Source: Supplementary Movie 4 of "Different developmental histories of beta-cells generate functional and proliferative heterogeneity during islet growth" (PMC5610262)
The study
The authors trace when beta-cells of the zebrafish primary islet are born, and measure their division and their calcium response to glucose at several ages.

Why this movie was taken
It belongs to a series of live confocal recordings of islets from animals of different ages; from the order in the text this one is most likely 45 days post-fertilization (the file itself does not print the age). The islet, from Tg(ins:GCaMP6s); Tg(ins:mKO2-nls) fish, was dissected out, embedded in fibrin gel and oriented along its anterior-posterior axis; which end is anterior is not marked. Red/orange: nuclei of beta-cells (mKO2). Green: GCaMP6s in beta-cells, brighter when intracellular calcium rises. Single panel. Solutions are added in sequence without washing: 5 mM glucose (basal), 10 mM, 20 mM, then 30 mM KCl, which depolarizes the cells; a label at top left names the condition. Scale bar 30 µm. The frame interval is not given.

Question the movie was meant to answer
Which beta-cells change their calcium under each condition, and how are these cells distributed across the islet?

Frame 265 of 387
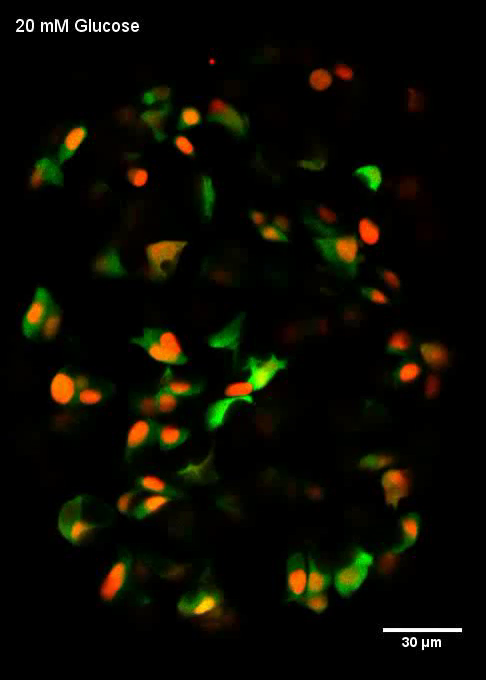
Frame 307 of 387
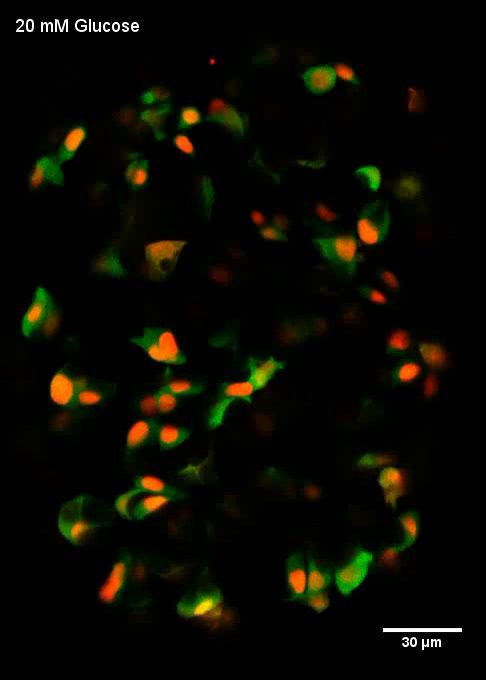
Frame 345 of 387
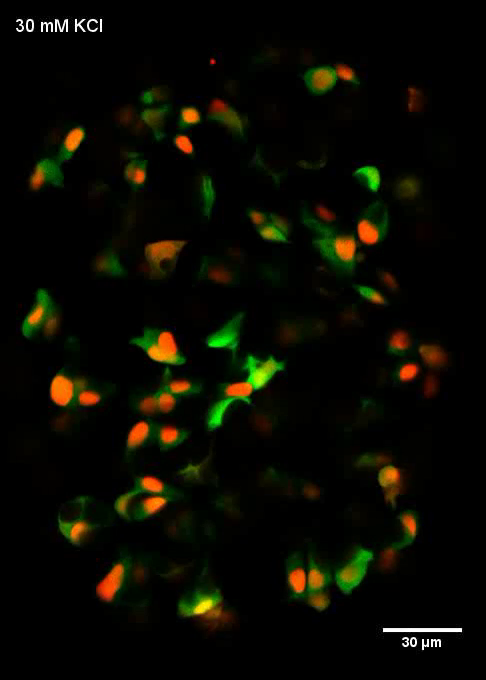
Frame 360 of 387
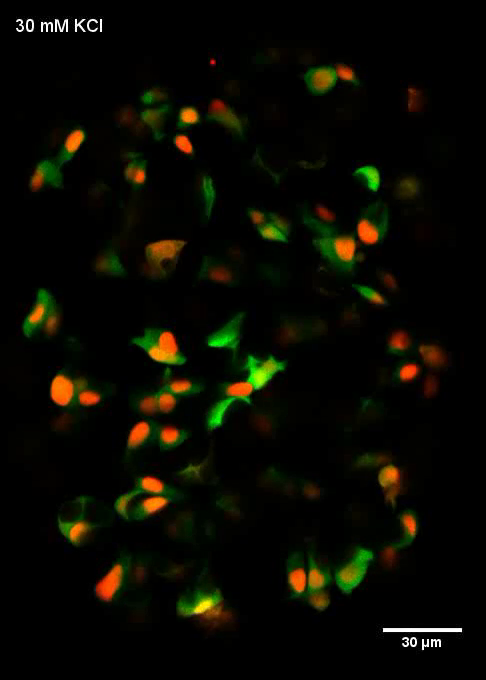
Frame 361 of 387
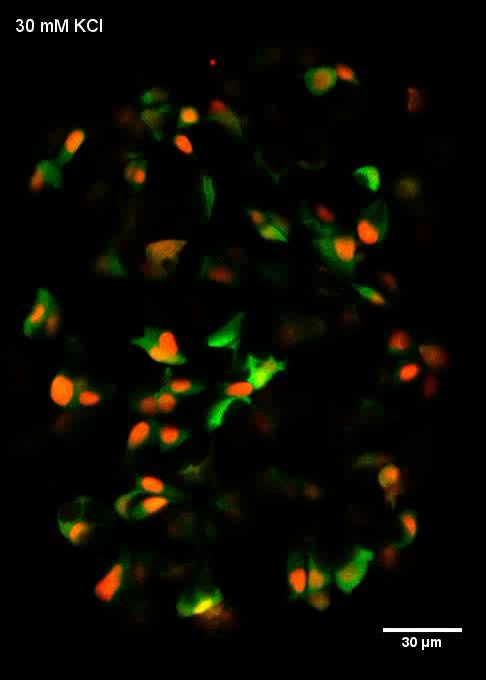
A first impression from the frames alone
Interior high responders shut down in constant 20 mM glucose while the periphery stays on, and KCl restores them. Seen: these interior cells fade before the KCl label while most peripheral responders hold their levels. By frames 331-345 the same cells regain strong signal, the angular cell more than fourfold. Inference: their calcium channels and sensor survive, so a hyperpolarizing influence is likely: K-ATP reopening from metabolic run-down, calcium-activated potassium channels, or local inhibition by somatostatin. Interior confinement hints at a local factor such as oxygen limitation in the core or delta-cell contact. A few cells begin to rise very slightly before the label, so part of the recovery could be spontaneous.

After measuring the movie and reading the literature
Central insulin cells dim, then brighten near KCl
In one fish islet in high glucose, 15 of 63 lit insulin cells, 11 of them in the inner part of the imaged plane, lost over 30% of their calcium signal and 12 of these brightened again around the KCl label; the cause is untested, and the paper's own figure disagrees with the movie about when KCl was added.

Beta-cells often fire calcium in bursts and pause between them even when glucose stays high. The question is whether central cells of this islet do more than pause: shut down in 20 mM glucose and need KCl to return.

What cannot be tested comes first. The files hold no logged KCl time, no 20 mM hold without KCl, no blockers, no oxygen change and no volume stack. The one check on KCl time, the paper's Supplementary Fig. 20, disagrees with the movie.

The brightness changes themselves are real. The angular cell falls from 122 to 22 between frames 254 and 307 and reaches 135 by 345; its two neighbours fall about 60% and recover. Drift is under half a pixel, and an unsaturated nearby nucleus stays level. Across the islet 15 of 63 lit bodies lose over 30%: 11 of 24 inner and 4 of 39 outer ones. Thirteen of 24 inner ones do not, so this is a bias, not confinement; a null that respects clustering gives p = 0.03. "High responders" is mixed too: the angular cell already oscillated in 5 mM, while the lower flank switched on only near frame 261.

The causal reading is weaker. Seven of 12 recovering cells turn at 318-323, at the label, but five turn earlier. Of the 48 other lit bodies only 5 rise and 21 fall after the label. The islet made three earlier dips in 20 mM in which inner cells also fell further, so the late fade may be a longer pause, though dip depth does not clearly predict it cell by cell.

Supplementary Fig. 20 shows this very islet. Its traces match the movie, but its KCl arrow falls at about movie frame 266, fifty frames before the label. Its panels look reversed as well: the lower flank is dark in "30 mM KCl" and lit in "20 mM". If the arrow is right, the fade came after KCl; weaker oscillations and 13 newly lit bodies at 260-291 would fit. If panels were swapped and the arrow misplaced, the movie stands. "Constant 20 mM" is therefore not certain.

All four other movies contain cells that wane and brighten after KCl, in two of them only after the KCl label; the interior bias is nominal in one of four. Adult zebrafish islets with poorly coupled, unequal cells are already described (PMC6546968).

I favour a pause followed by KCl re-excitation (45%), over early KCl with a sag (28%) or spontaneous cycling (22%). K-ATP channels, somatostatin and oxygen remain untested.

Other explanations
1. KCl acted earlier than labelled and the fade is a sag after depolarisation. About 28%. FOR: the two traces in Supp. Fig. 20B match this movie by onset, peak and end; the KCl arrow falls at about movie frame 266, not 318 (read by eye). From about frame 255 oscillation power falls (0.093 to 0.032 of maximum) and 13 bodies switch on at 260-291, including the lower flank, against one clear newcomer above its earlier maximum after 318. In Movie 3, 26 of 80 bodies fall over 30% after the KCl label and 21 of them rise later. AGAINST: the arrows may be hand placed; the '20 mM' and 'KCl' panels of Supp. Fig. 20A look swapped relative to the movie, and a simple swap would leave the movie label right; the jump at 251-253 fits the preceding burst rhythm; the re-rise at 318-323 then needs another cause.
2. Spontaneous slow oscillation, with KCl incidental. About 22%. FOR: five early turns; few other cells rise after the label; the angular cell oscillates even in 5 mM; KCl takes about 16, 50 and 6 frames to act in Movies 1, 2 and 5 and longer in Movie 3. AGAINST: clustering of turns at the label and a smooth rise to a sustained plateau.
3. Focus, motion, bleaching or encoding. About 5%. FOR: single plane, saturated nuclear controls. AGAINST: drift below 0.5 px, recovery, cell-specific timing, one unsaturated nucleus steady.
Local core inhibition or metabolic run-down could underlie the leading account but has no test here; three earlier brief interior dips with recovery speak against oxygen exhaustion.

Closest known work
Nearest opened: PMC6546968 (passages): adult zebrafish islets in 2, 12, 20 mM glucose then KCl, 87 single-cell traces; some cells active at basal glucose, different activation thresholds, poorly coupled. Same: desynchronised single cells under the same sequence, including a basal-active cell. Left as new: the in-plane interior bias of fading (11 of 24 against 4 of 39), in one islet; not seen in the passages read.
PMC6300091 (opened, passages): 5 dpf islets, asynchronous glucose oscillations ex vivo, then 30 mM KCl to confirm excitability; no core-edge comparison in the passages read.
PMC9007585 (opened, passages): in vivo zebrafish islet cells move between active and silent states, delta-active/beta-silent states measured; relevant to somatostatin, but not dissected islets in 20 mM.
Not opened, abstracts only: PMC8988149 (activation, activity, deactivation in mouse slices), PMC11820133 (peripheral cells lead, central cells most synchronised in mouse islets), PMC3138450 and PMC2678100 (oxygen models of avascular islets).

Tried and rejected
Splice at frame 252: suspected because 46 of 72 bodies rise together and none falls, but the published traces align linearly across it and it fits the burst rhythm; not shown. Brightness as cause of the radial bias: partial rho 0.51, rejected. Trough depth at frame 250 predicting the late fade: not clear (rho 0.23, p = 0.09). Position along the x or y axis instead of depth: rho -0.20 (p = 0.11) and 0.02. Movement and bleaching: rejected as the main effect. Exact KCl time from the usual 51/201/351 schedule: the published trace has about 111 extra frames before the movie starts, and no single schedule fits labels and arrows; unresolved.

